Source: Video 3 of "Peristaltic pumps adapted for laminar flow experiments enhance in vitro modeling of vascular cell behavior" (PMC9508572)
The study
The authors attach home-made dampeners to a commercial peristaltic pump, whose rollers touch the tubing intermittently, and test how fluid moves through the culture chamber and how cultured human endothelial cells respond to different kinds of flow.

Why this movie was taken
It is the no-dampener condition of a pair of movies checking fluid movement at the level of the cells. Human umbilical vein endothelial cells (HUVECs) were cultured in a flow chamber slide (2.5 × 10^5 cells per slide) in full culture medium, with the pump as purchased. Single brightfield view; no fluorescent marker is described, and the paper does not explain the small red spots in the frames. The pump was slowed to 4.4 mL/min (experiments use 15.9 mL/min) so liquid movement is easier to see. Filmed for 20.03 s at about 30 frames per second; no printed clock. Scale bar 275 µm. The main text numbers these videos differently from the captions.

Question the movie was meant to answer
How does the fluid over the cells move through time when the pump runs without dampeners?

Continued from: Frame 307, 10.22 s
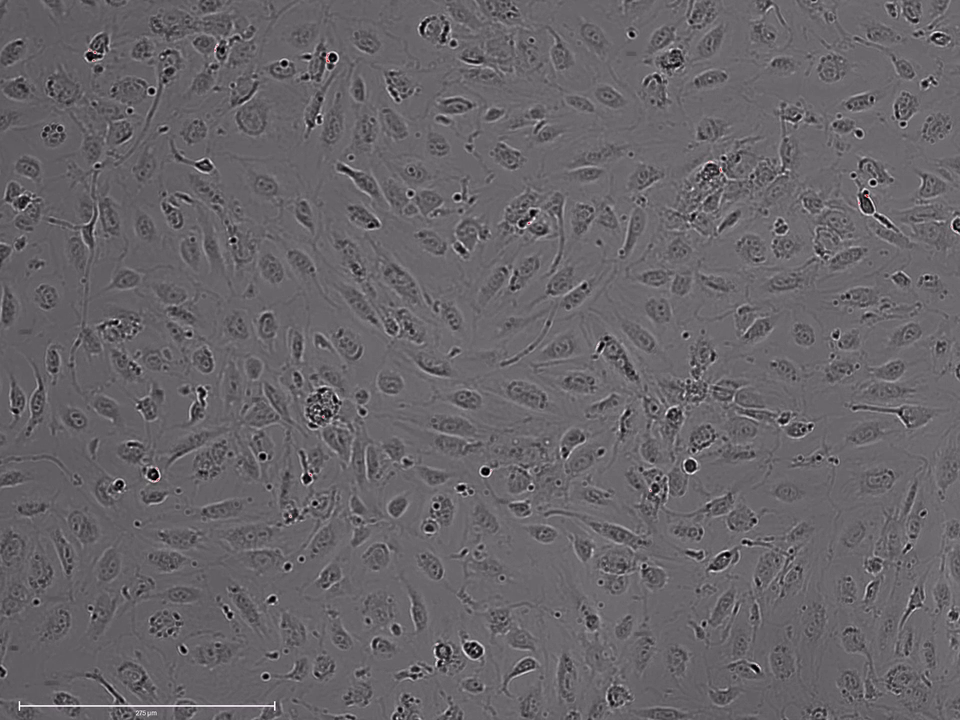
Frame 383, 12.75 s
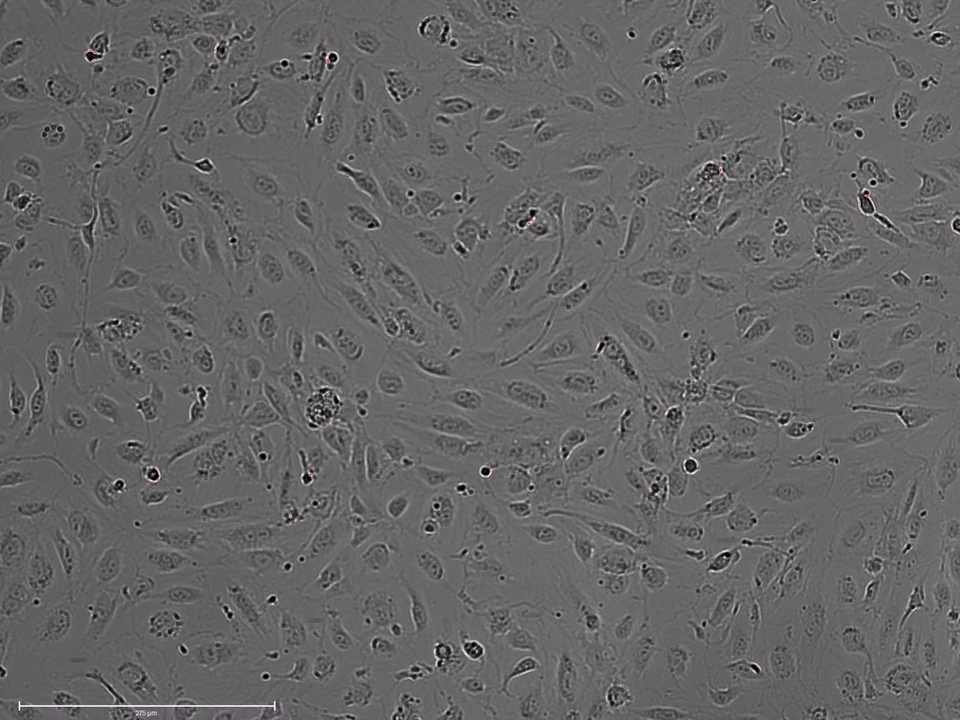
The fluid over the endothelium settles back into fast forward flow after the double reversal. Particles close to the cells go on accelerating, reaching about 0.9 mm/s near 10.4 s, and from then through 12.75 s they drift downstream at about 1–2 mm/s without stopping or turning. Fainter smears along the same axis probably mark faster particles above. No group of compact suspended bodies reappears.

If events came twice as often, one would have fallen near 11.8 s, but particles stream through that time, so the 3.8 s spacing holds, with the next disturbance due near 13.7 s. The large granular cell is back in its downstream-leaning position by about 10.5 s and stays there, as expected if the drag holding it has become steady. Nuclei, borders, thin processes and attached debris keep their places, so the endothelium is probably under one-way shear for most of each cycle.

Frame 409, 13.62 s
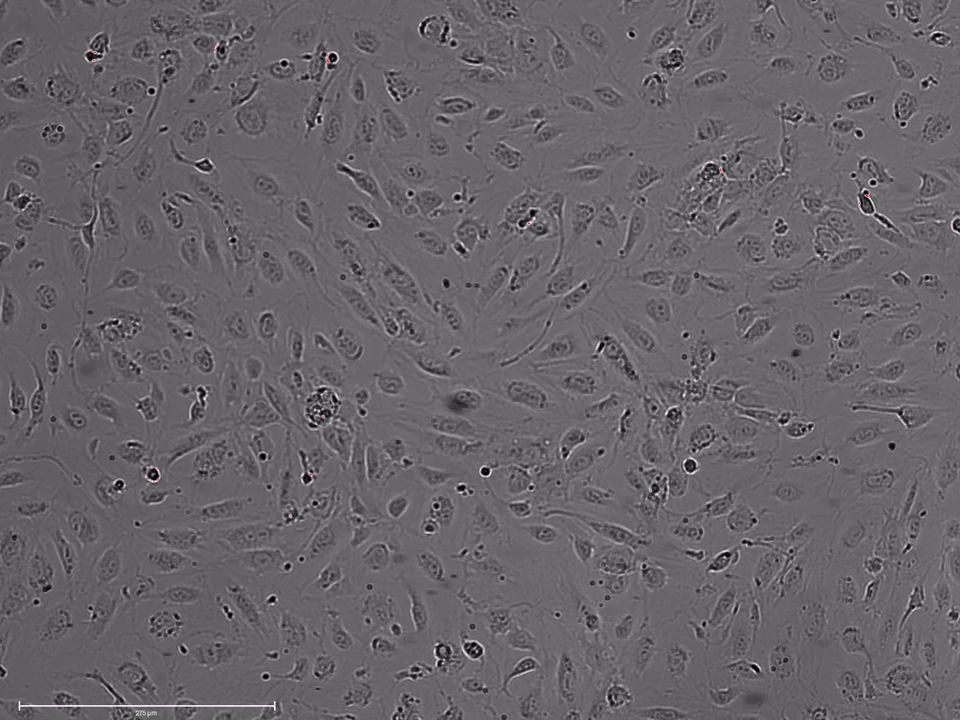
The forward flow over the endothelium fades and nearly stops for a fourth time, close to the 13.7 s predicted from the earlier rhythm. Particles near the cells stream downstream until about 13.3 s. One close to the cells then slows from about 0.6 mm/s near 13.4 s to below 0.1 mm/s by 13.62 s. At 13.55 s the softer bodies above are still smeared; by 13.62 s many are compact. Because motion up to this moment is downstream, this is the stop before any backflow, and the drag on the cells has probably fallen close to zero.

The four events are about 3.8 s apart, which fits a regular roller cycle delivering roughly 0.28 mL each time at 4.4 mL/min. With the same tubing, the experimental 15.9 mL/min would bring an interruption about every second.

The large granular cell has again sprung about 0.8 µm upstream, while the spread cells and most attached debris hold their places.

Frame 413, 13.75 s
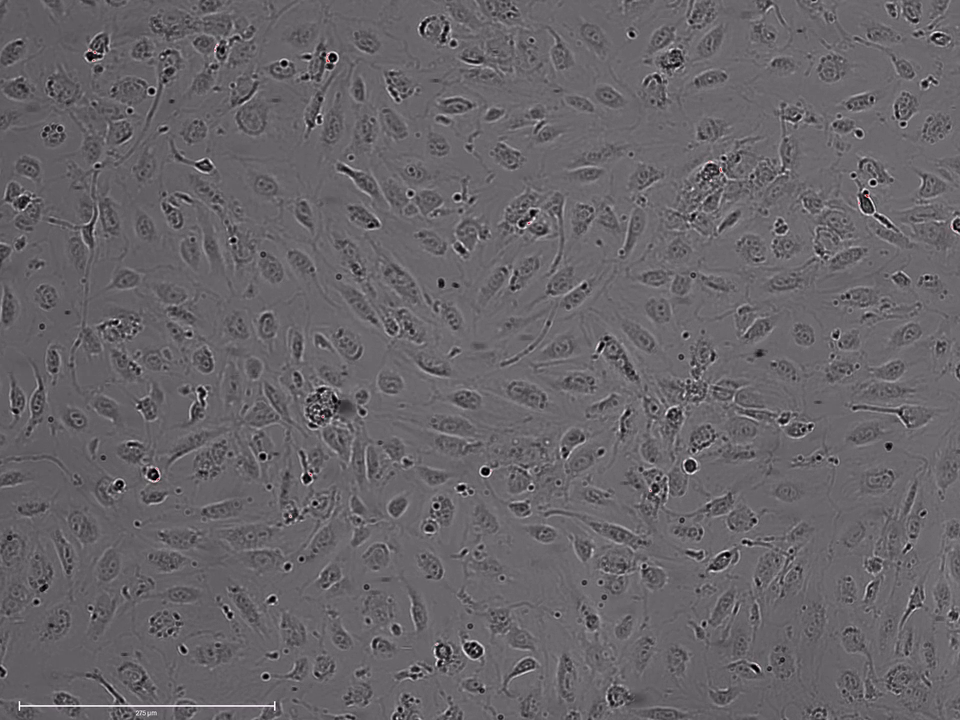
The fluid over the endothelium runs backward, fastest well above the cells, so the layer is probably feeling brief, weak reversed shear. The darkest suspended body lies over one cell at 13.62 s and has barely shifted by 13.69 s. By 13.72 s it has moved about 120 µm upstream, beside the large granular cell. A less blurred particle farther right moves only about 20 µm, and the small, crisp ones nearest the cells about 3–5 µm. That fits slower flow near the wall, the gradient that sets shear, though particle heights are unknown.

Positions match at 13.72 and 13.75 s, suggesting the second stop, although repeated video frames could mimic it. Forward restart is not yet visible.

The large granular cell stays sprung about 1 µm upstream while forward drag is absent. Nuclei, borders and attached debris around it stay put, so only the body that probably stands highest in the stream visibly yields.

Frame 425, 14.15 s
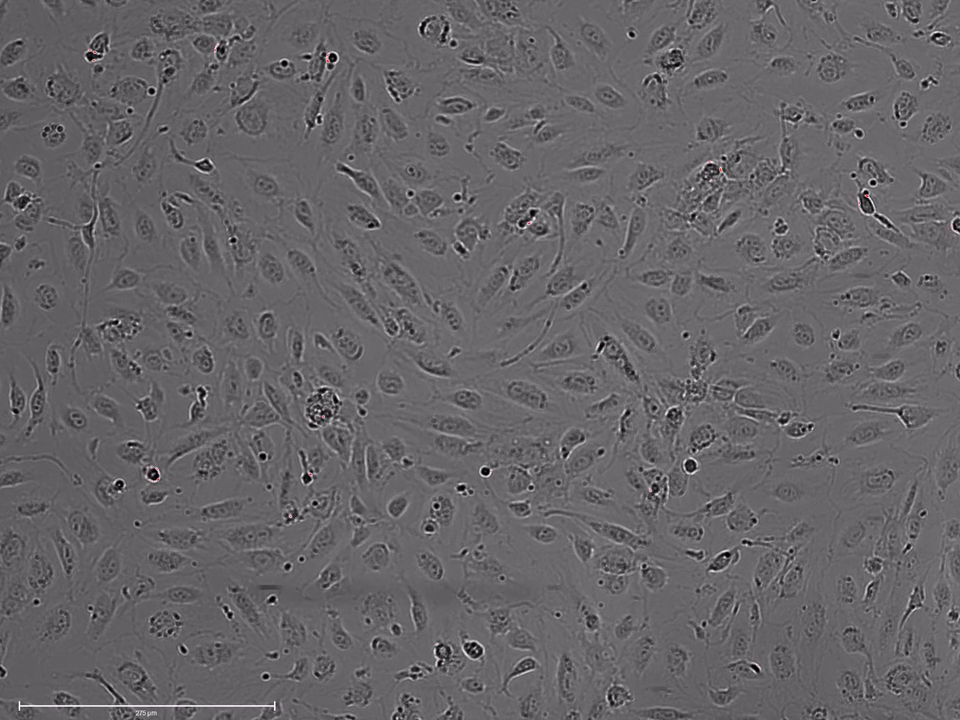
The fluid over the endothelium restarts downstream, so 13.75 s was close to the second stop. The dark body beside the large granular cell becomes a rightward smear by 13.82 s, its centre about 65 µm away. Particles close to the cells lag: one above the centre of the layer moves about 2–4 µm by 13.82 s, then about 15 µm more by 13.89 s, and others reach about 0.8 mm/s only near 14.1 s. Forward shear on the cells therefore builds over about 0.3–0.4 s rather than switching on at once.

By 14.15 s a faint smear about 300 µm long crosses the lower cells. If one body drew it within a 1/30 s exposure, it moved at roughly 9 mm/s or more, supporting fast flow as the cause of the higher particles' disappearance.

The large granular cell is still being pushed back, with about 0.3 µm left to recover at 14.15 s. Spread cells take the returning drag without visible deformation.

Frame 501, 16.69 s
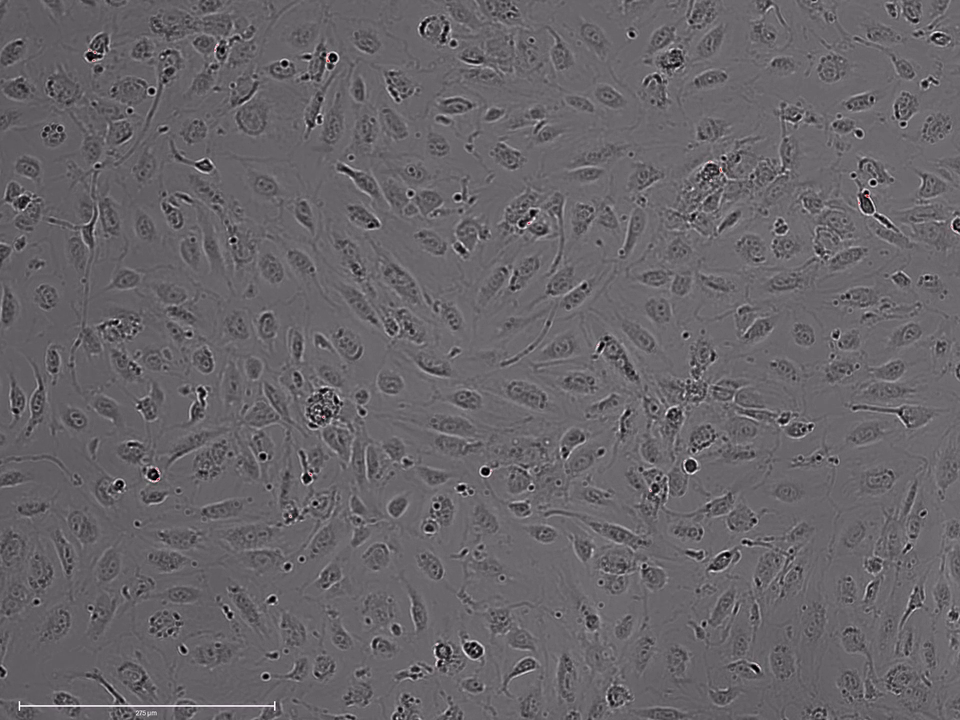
The fluid over the endothelium settles into the fast forward phase of the pump cycle, so the cells are again under one-way shear. Particles close to the cells pass about 1 mm/s near 14.3 s and then stream downstream at about 1–2 mm/s through 16.69 s, without a stop or reversal. An event midway between the expected ones, near 15.6 s, would have interrupted them and did not. The next disturbance is due near 17.4 s.

The large granular cell is back in its forward-flow position by about 14.35 s. It was displaced by more than half for about 0.7 s in the last event, so if it follows drag, the endothelium spends roughly a fifth of each 3.8 s cycle under weak or reversed shear.

Nuclei, borders, thin processes and attached rounded bodies are where they were before the last reversal. Repeated swings in drag have therefore left no visible cumulative displacement, although fast signalling inside the cells would not show in brightfield.

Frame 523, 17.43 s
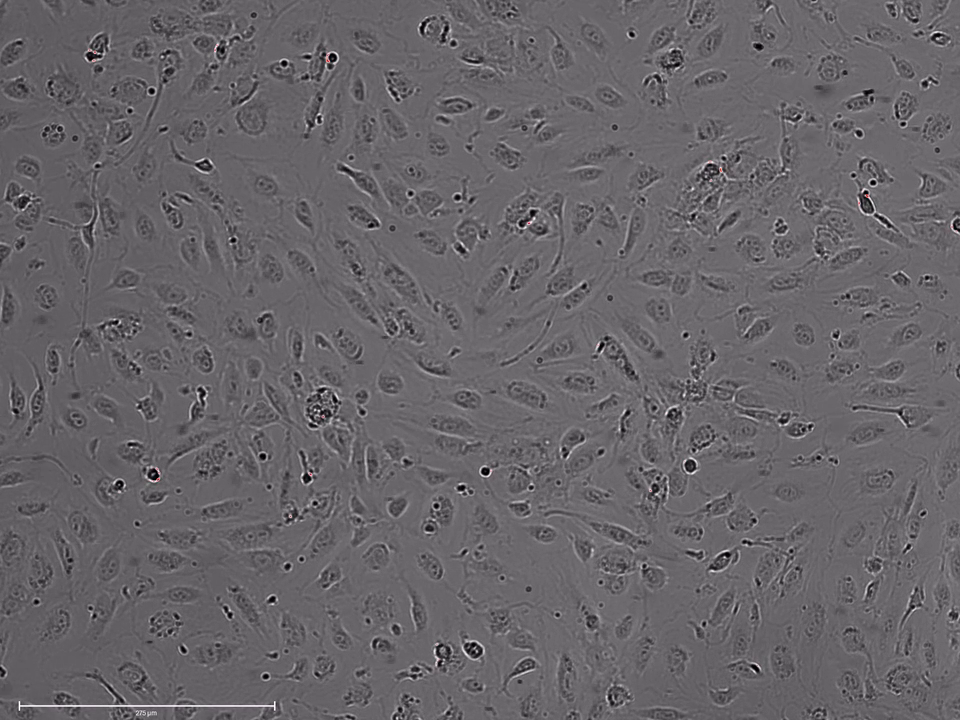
The forward flow over the endothelium fades for a fifth time, on the predicted 17.4 s schedule. Particles near the cells stream downstream at more than 1 mm/s until about 17.0 s. One close to the cells then slows from about 0.5 mm/s near 17.2 s to 0.3 and 0.2 mm/s, and is almost still at 17.43 s. A darker particle, probably a little higher, moves at roughly 1 mm/s between 17.19 and 17.29 s and is also nearly halted by the end. By then many bodies above look nearly round, and some particles near the cells' focal plane have crisp rims.

Forward shear therefore seems to fade over 0.3–0.4 s before any backflow, which has not yet begun, so full-strength drag lasts less of each cycle than the moment of reversal alone would suggest.

The large granular cell springs upstream as the drag fades, by about 0.4 µm at 17.29 s and 0.8 µm at 17.43 s, while the spread cells do not visibly move.

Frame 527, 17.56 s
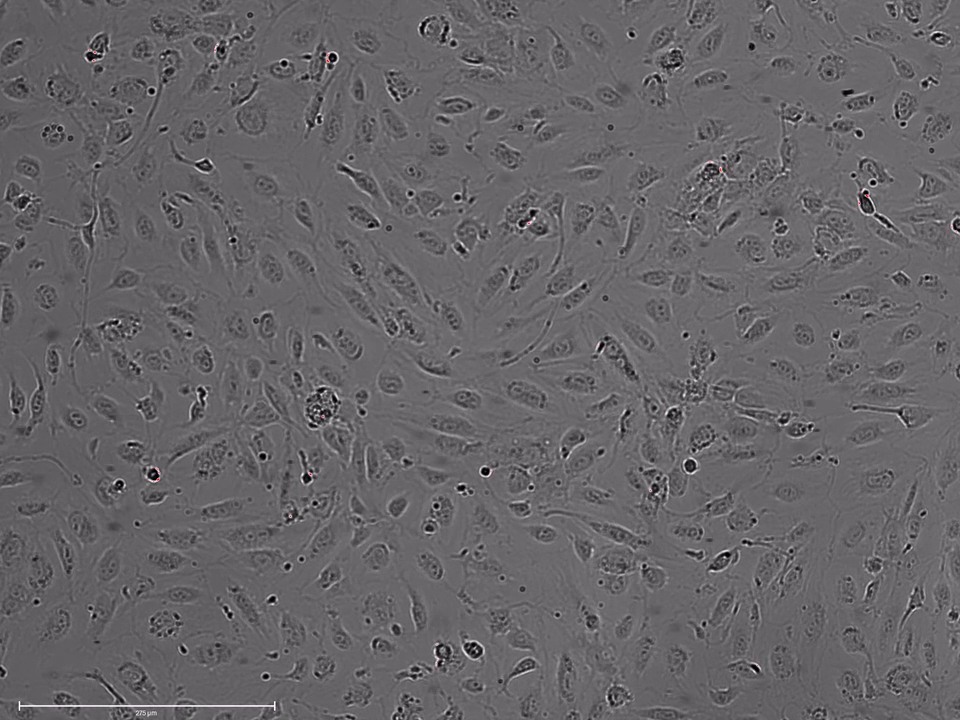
The fluid over the endothelium reverses for the fifth time and by 17.56 s has nearly stopped again. A soft, dark body well above the cells moves about 105 µm upstream by 17.49 s and about 110 µm more by 17.56 s, roughly 1.7 mm/s, and is compact at the end as it nears the second stop. A dark, sharper particle near the upper right moves only about 20 µm over the same time, and several small, crisp ones near the cells' focal plane only about 3–5 µm. Fluid recoil is thus large above the layer and slight next to it, as expected near a wall.

The particles closest to the cells move back at about 0.03 mm/s, against about 1 mm/s in forward flow. Reversed shear therefore probably reaches the cells, but at only a few per cent of the forward level and for about 0.1 s. The forward restart is not yet visible.

The large granular cell stays about 1 µm upstream of its forward-flow position; spread cells do not shift.

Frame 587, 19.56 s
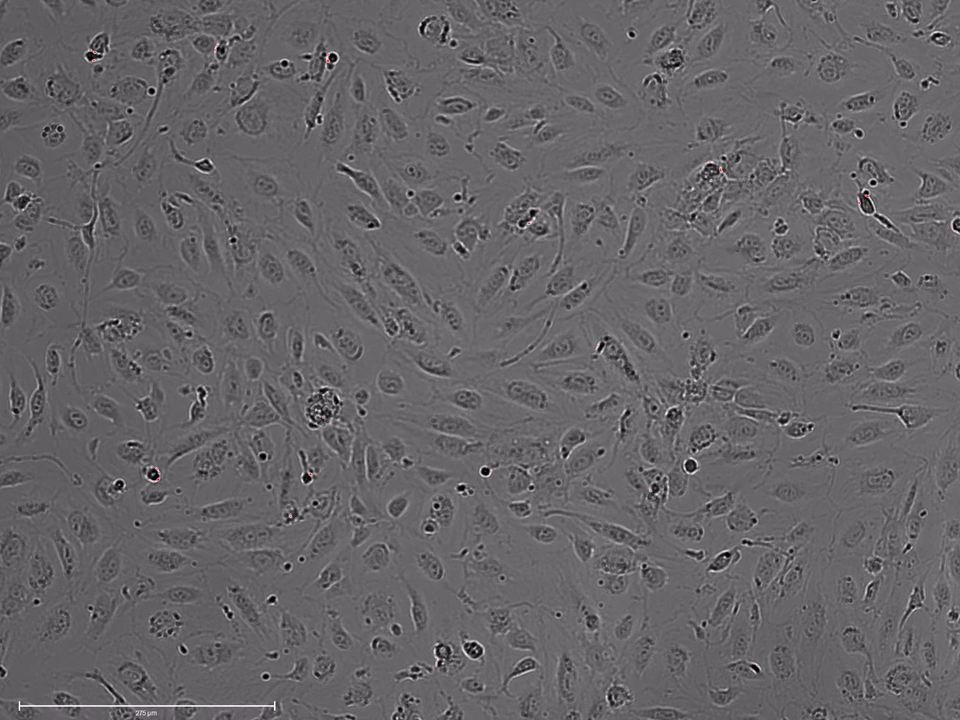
Forward flow over the endothelium restarts and lasts through 19.56 s, ending the fifth roller event. By 17.63 s the soft body that had run upstream is a smear about 70 µm downstream. Particles close to the cells again lag, moving at about 0.1 mm/s near 17.7 s, 0.3 mm/s near 17.8 s and 0.7 mm/s near 17.9 s, so drag at the endothelial surface takes about 0.4 s to rebuild. The large granular cell is pushed back downstream over the same time and is in place by about 18.1 s.

From then on particles near the cells stream downstream at about 1–2 mm/s. A rhythm twice as fast would have brought a stop near 19.4 s, and none occurs. The next event is due near 21.3 s, after filming ends.

Nuclei, borders and attached debris of the spread layer remain in place. Across five events the endothelium has met forward shear broken by brief stops and weak reversals, without visible realignment, which would take hours anyway.

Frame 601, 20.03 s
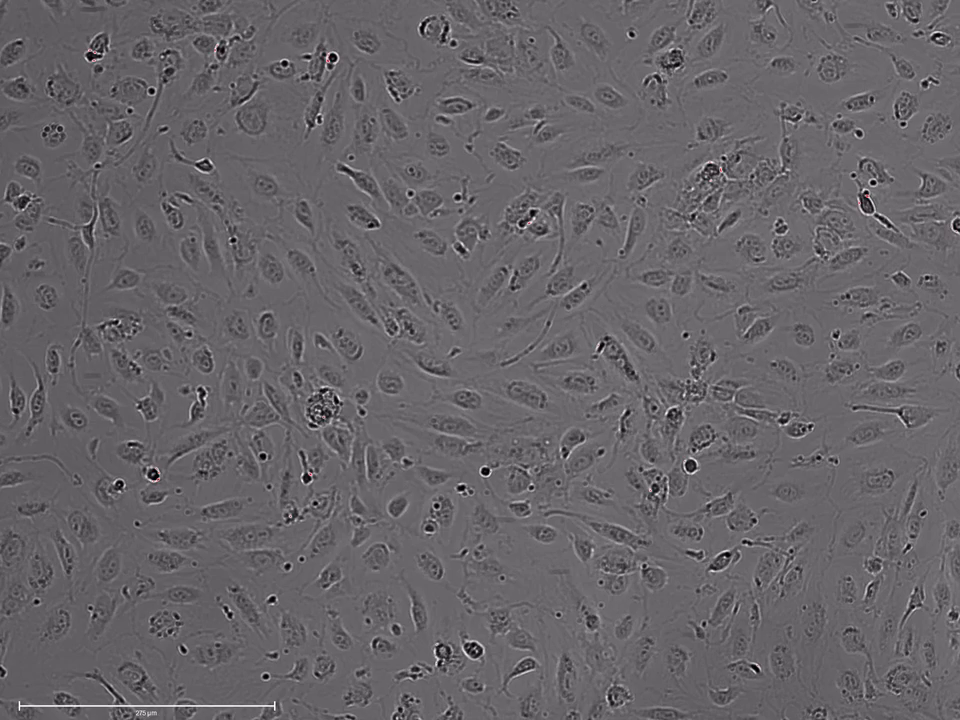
The fluid over the endothelium stays in its fast forward phase to the end of filming. Particles near the cells can be followed downstream at about 1–2 mm/s between 19.56 and 20.03 s, with no stop. This is expected about 2.5 s after the fifth roller event, with the next due near 21.3 s.

Nuclei, borders, thin processes and attached rounded bodies hold their places, and the layer still has no common alignment. The movie therefore shows that, without dampeners, forward flow over these cells is interrupted about every 3.8 s by the same sequence of fading, brief backflow and restart. The shear reaching the cells is inferred from particles at unknown heights and from the large granular cell, which swung about 1 µm upstream each time drag was lost and now leans downstream again. Whether the spread cells sense each event, for instance through ion channels or junctional complexes, cannot be read from brightfield.

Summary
Cultured endothelium takes its mechanical cue from the drag of moving fluid. Here an undamped roller pump supplies that fluid in an interrupted stream, probably because each roller that releases the tubing lets it re-expand and pull fluid back. For most of the 20.03 s, particles near the HUVECs drift rightward at about 1–2 mm/s while those higher up are smeared by faster flow. Five times, about every 3.8 s (first stops near 2.25, 6.0, 9.8, 13.6 and 17.4 s), the flow fades over a few tenths of a second, runs backward for about 0.1–0.2 s, stops again and rebuilds over about 0.4 s.

During backflow, bodies well above the cells travel about 110–240 µm upstream, but the particles nearest the cells only about 2–6 µm. Reversed shear at the cell surface is therefore probably a few per cent of forward shear, so each event is mainly a loss of drag. Spread cells, nuclei and processes do not move measurably. One large granular, vacuolated cell does: it springs about 1 µm upstream at every event and is pushed back as flow returns, and a few attached rounded bodies shift by about 0.3–0.4 µm.

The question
Without dampeners, fluid over the cells moves forward but is interrupted in a regular cycle of fading, backflow and restart. The movie answers this clearly for direction and timing. All five events show backflow, near 2.27–2.40, 6.01–6.21, 9.81–10.02, 13.69–13.75 and 17.43–17.56 s, and all five restarts can be followed near the cells. No event falls between them. Judged by the granular cell, drag is well below its forward level for about 0.7 s, roughly a fifth of each cycle.

The paired movie with dampeners, at the same pump rate, shows particles near the cells moving forward throughout, with no comparable stop or reversal, so the interruptions are probably removed by the dampeners. Peak speed and wall shear remain unknown because fast particles smear and heights are unmeasured. The waveform at 15.9 mL/min is not shown.

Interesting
1. The granular cell acts as a drag gauge. It leans downstream in forward flow and recoils about 1 µm when drag is lost, while flat neighbours hold still, perhaps because it stands higher in the stream or is softly tethered. The motion is clear in all five events; the cause is a guess. Calcium imaging, with beads at known heights, would test whether the flat cells sense the same brief loss of drag.

2. The layer has no common alignment here, and its earlier exposure is not given. In the paper's 24 h companion movies, a simple alignment index rises from 0.13 to 0.88 along a single axis, probably the flow axis, with dampeners. Without them it rises only from 0.15 to 0.47, in patches pointing in different directions. That suggests interrupted flow hinders alignment, in line with other work where sustained one-way shear aligns endothelial cells and disturbed shear prevents adaptation (PMC3164210). These are single fields, so replicates and a reversal-free pulsatile control would be needed to say whether the reversal or the loss of drag matters.

3. Rounded bodies and the vacuolated cell stay attached through all five events despite being moved. Dying cells may keep firm adhesions, and some drifting particles may be debris shed earlier. Attachment is clear; death and origin are guesses. Annexin V and propidium iodide staining, plus imaging the collected effluent, would test this.

